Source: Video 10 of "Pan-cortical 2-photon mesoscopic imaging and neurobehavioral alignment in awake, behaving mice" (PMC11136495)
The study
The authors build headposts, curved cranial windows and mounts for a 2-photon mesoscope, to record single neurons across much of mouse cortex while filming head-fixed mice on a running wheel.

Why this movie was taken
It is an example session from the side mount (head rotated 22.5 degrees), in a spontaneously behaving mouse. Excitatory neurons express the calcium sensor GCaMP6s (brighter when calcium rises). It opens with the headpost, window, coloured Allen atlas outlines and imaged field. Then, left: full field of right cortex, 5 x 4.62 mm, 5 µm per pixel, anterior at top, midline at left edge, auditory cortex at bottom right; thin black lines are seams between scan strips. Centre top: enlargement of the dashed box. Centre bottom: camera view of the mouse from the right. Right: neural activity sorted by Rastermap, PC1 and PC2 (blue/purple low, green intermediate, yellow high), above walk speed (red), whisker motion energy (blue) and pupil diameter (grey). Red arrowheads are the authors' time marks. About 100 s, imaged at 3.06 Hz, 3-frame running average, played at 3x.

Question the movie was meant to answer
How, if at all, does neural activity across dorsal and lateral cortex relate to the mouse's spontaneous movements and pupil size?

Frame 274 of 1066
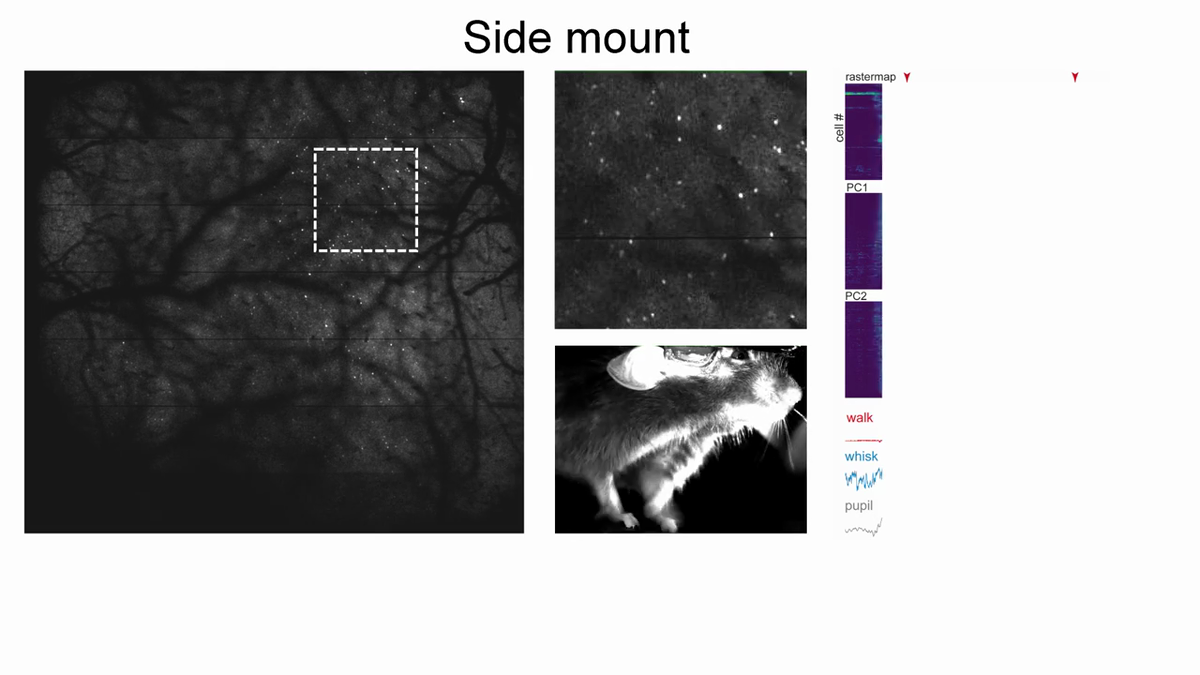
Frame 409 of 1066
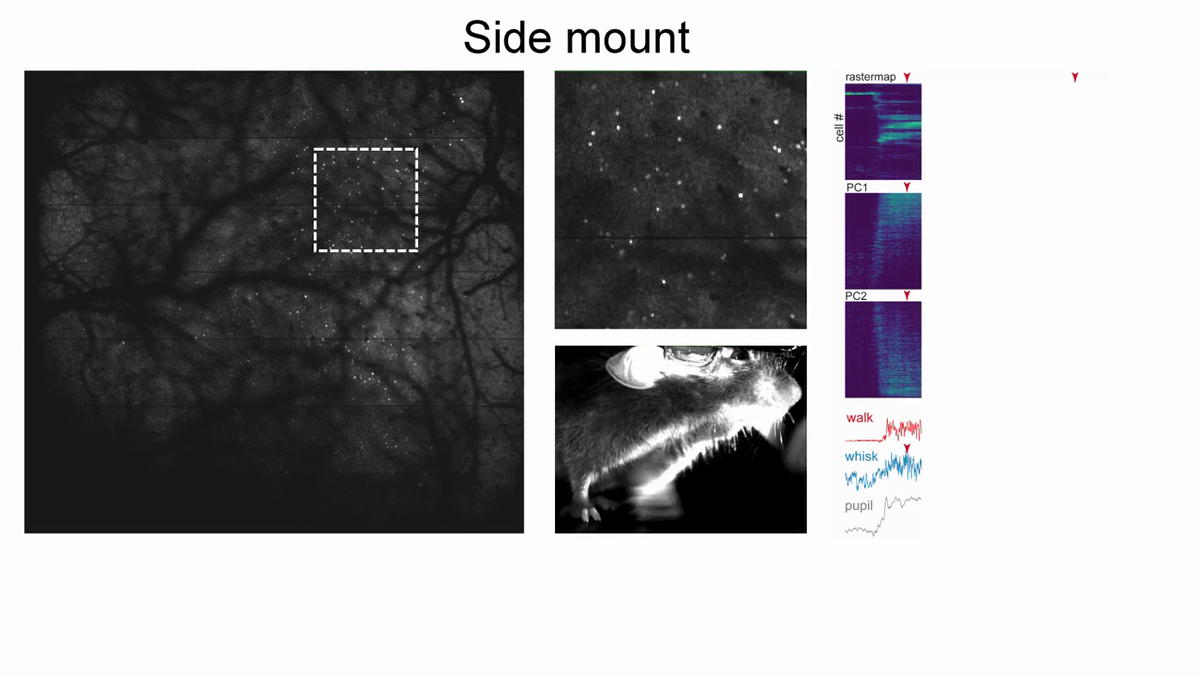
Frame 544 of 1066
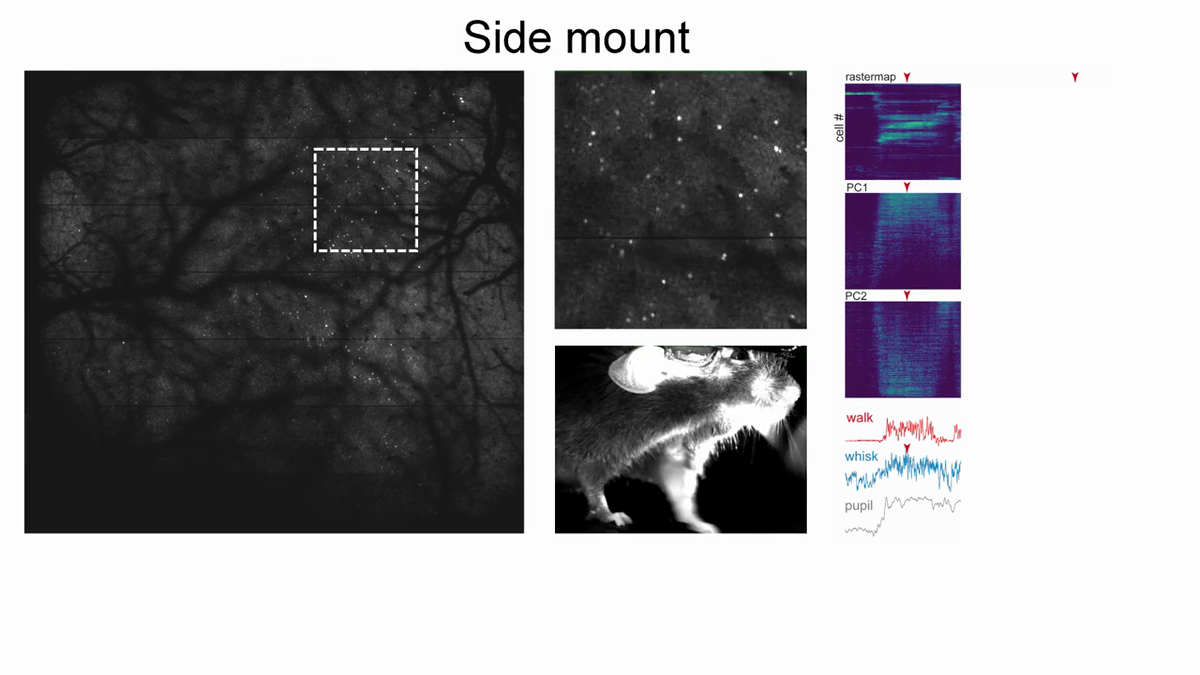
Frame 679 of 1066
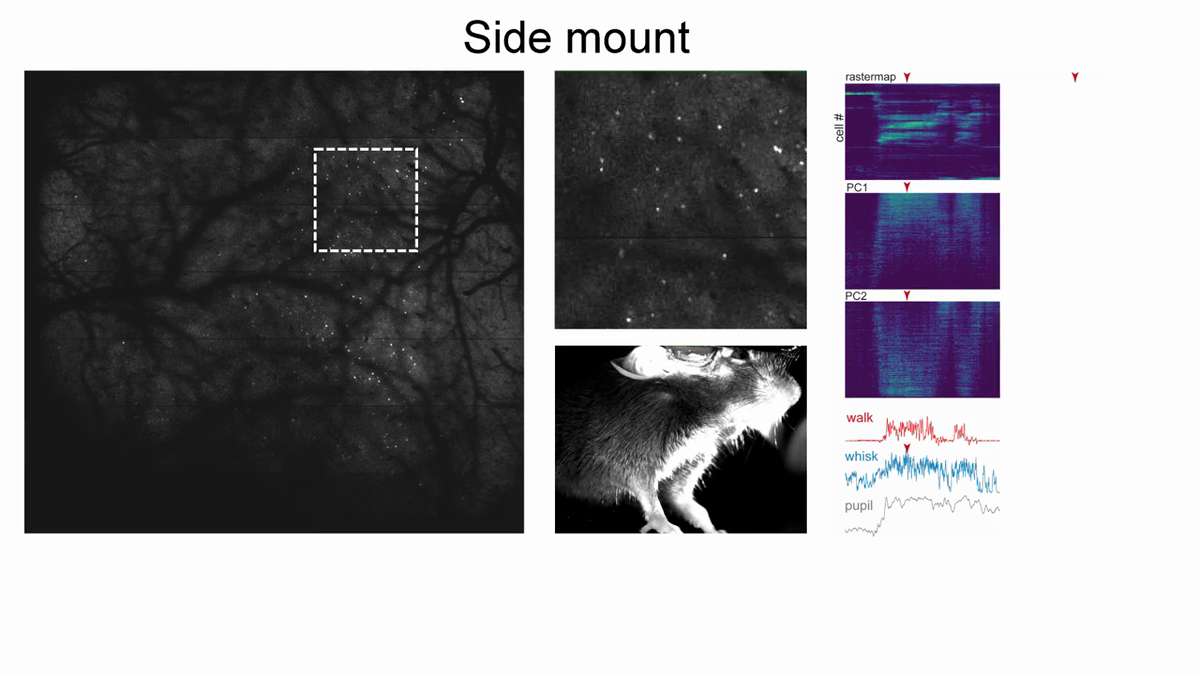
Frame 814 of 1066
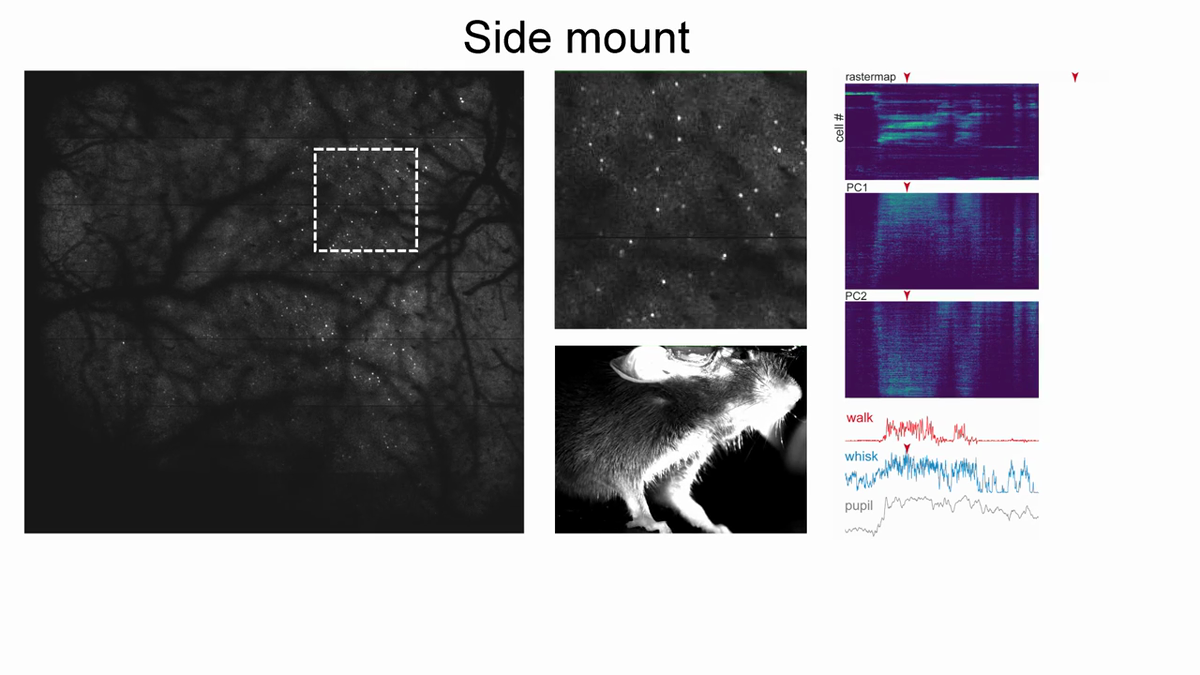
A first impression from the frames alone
Two non-overlapping neuron groups mark stillness before and after arousal, so cortex does not return to its starting state when the mouse stops. Seen: a narrow Rastermap band is bright in the opening stance, fades as the first movement begins, and does not clearly return in any later pause. The bottom group is silent in that stance, appears after the first walk, dims in the second walk and returns stronger afterwards. The body is nearly still in both conditions, but the pupil is larger in the later pauses. Inference: stillness is represented by different neurons depending on recent arousal or movement history, a form of hysteresis. Lasting noradrenaline or acetylcholine could suppress one group and release the other. Alternatives are posture, a slight depth shift, or slow drift being sorted into separate bands.

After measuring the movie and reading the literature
Different pauses, different active cortical neurons
In this one mouse each pause in movement has a partly different small set of bright cortical cells, but the number of cells active only before the first walk (44 of 944) is what chance timing gives, so a lasting "before versus after arousal" switch is not shown.

First, what could not be tested: the movie has one opening stance, no reference dye, and no second pause matched for pose and pupil. The cause of the change is therefore open.

What is seen is as described. One narrow Rastermap band (3 of 94 pixel rows) is bright in the opening stance, fades around the first movement and does not return (0.49 to 0.10 or less). A bottom group is dark then, appears when the first walk stops, dims in the second walk and returns (0.04 to 0.44).

The inference that stillness is held by two groups set by arousal history is not supported. The stances are not equivalent: the opening one has continuous whisking, a small pupil and a different pose. The bottom group fades within the last long pause. In the pixels, 44 of 112 opening-active spots stay below average in three later pauses, which time-shifted data also give (33-58). Separate pauses resemble each other weakly whether or not the opening is included. Mean brightness returns and lateral drift is negligible, though a depth change of a few micrometres cannot be excluded.

Some measurements lean the other way. Spots quiet in the opening but raised in both of the first two post-walk pauses number 38 of 944 (null 11-28), and the second and last pauses share 47 (null 17-37), while opening and last share 25 (null 23-43). Yet the first post-walk and last pauses share only 26 (24-44), so there is no simple before/after division. The null ignores walk-locking, which may inflate these excesses. A small set, 10 spots, is raised in all of the opening, second and last pauses (null 0-7).

Video 8 has the same layout, and there the opening band stays absent although the pupil re-constricts to near baseline by eye, an outcome the first reader listed as refuting. Its raw opening-only count is borderline (52; null 29-51) with frozen late frames. In Video 9, 10 of 20 opening-active spots return in one later pause (null 1-9) and 0 of 20 in another (null 0-5).

The source paper notes low-arousal neurons and sustained inter-walk activity, and Fig 4 supp 1 plots groups confined to single inter-walk intervals. The Rastermap paper, which I opened, states that different subsets are active at different times within sitting and running. The display was read correctly, the phenomenon is known in kind, and what is left is a possible recurring post-walk group in one mouse.

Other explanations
1. True arousal-history hysteresis (lasting noradrenaline or acetylcholine). About 15%. For: larger pupil in later pauses; the post-walk excesses (38 and 47 spots); the lost opening band; the borderline Video 8 count. Against: opening-only spots not in excess (44; 33-58); first post-walk and last pauses share no more than chance (26; 24-44); the bottom group fades within the last pause; in Video 8 the band stays lost after the pupil constricts; in Video 9 half of the opening-active spots (10 of 20) return in one later pause. No neuromodulator was measured.
2. Posture- or whisking-specific rest activity, a specific form of the favoured explanation. For: the opening stance is a different pose with ongoing whisking. Untestable against history with one opening stance.
3. Focus or depth shift at the first walk. About 10%. For: a permanent step at first movement is what it would give, and no reference fluorophore is shown. Against: shifts <=0.1 displayed px and a near-unchanged blurred image (insensitive to a few micrometres, at about 10 um per displayed pixel); the bottom group goes on and off reversibly; inter-walk bands also appear in a session with online z-correction (Fig 4 supp 1b).
4. Baseline or excerpt-edge effects. About 10%. For: the Fig 6 legend gives a rolling 30 s baseline and the band sits at the excerpt start. Against: opening-active spots are present in raw pixels without that baseline.

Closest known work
PMC11706777 (Rastermap; opened). Nearest. Mouse two-photon, spontaneous behaviour; patterns last hundreds of milliseconds to tens of seconds and divide into running and sitting classes, "but, within those classes, different subsets of neurons were active at different times"; it also shows groups at the beginning and end of running. Same: different rest subsets at different times. Differs: no before/after-arousal comparison. Left as new: only a possible recurring post-walk group, in one mouse.
PMC11136495 (source; opened): Fig 4 supp 1 shows inter-walk groups.
PMC10238096 (cholinergic and noradrenergic axons track pupil and movement) and PMC8853659 (diverse arousal effects on populations): search openings only, not opened.

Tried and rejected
The first digitisation used wrong raster bounds and was discarded; registration failed and was replaced; the first Video 8 crop failed and was redone. The digitised pupil trace is contaminated by printed labels at its start, and by the scale-bar label late, so pupil size there was read from the pictures. In the inset (110 spots) opening-only spots were 2, null 1-8. Video 8 frames from about 92 s appear frozen (windows at 92 and 96 s correlate 1.0), so its last pause, and hence its opening-only count, is unreliable. The camera average at 54.5-60 s includes movement. The circular-shift null removes shared walk-locking and so may inflate the post-walk excess. An earlier draft gave 0.46 for the return of the opening pattern in Video 9; that value compares two later pauses, and the opening's highest is 0.41.

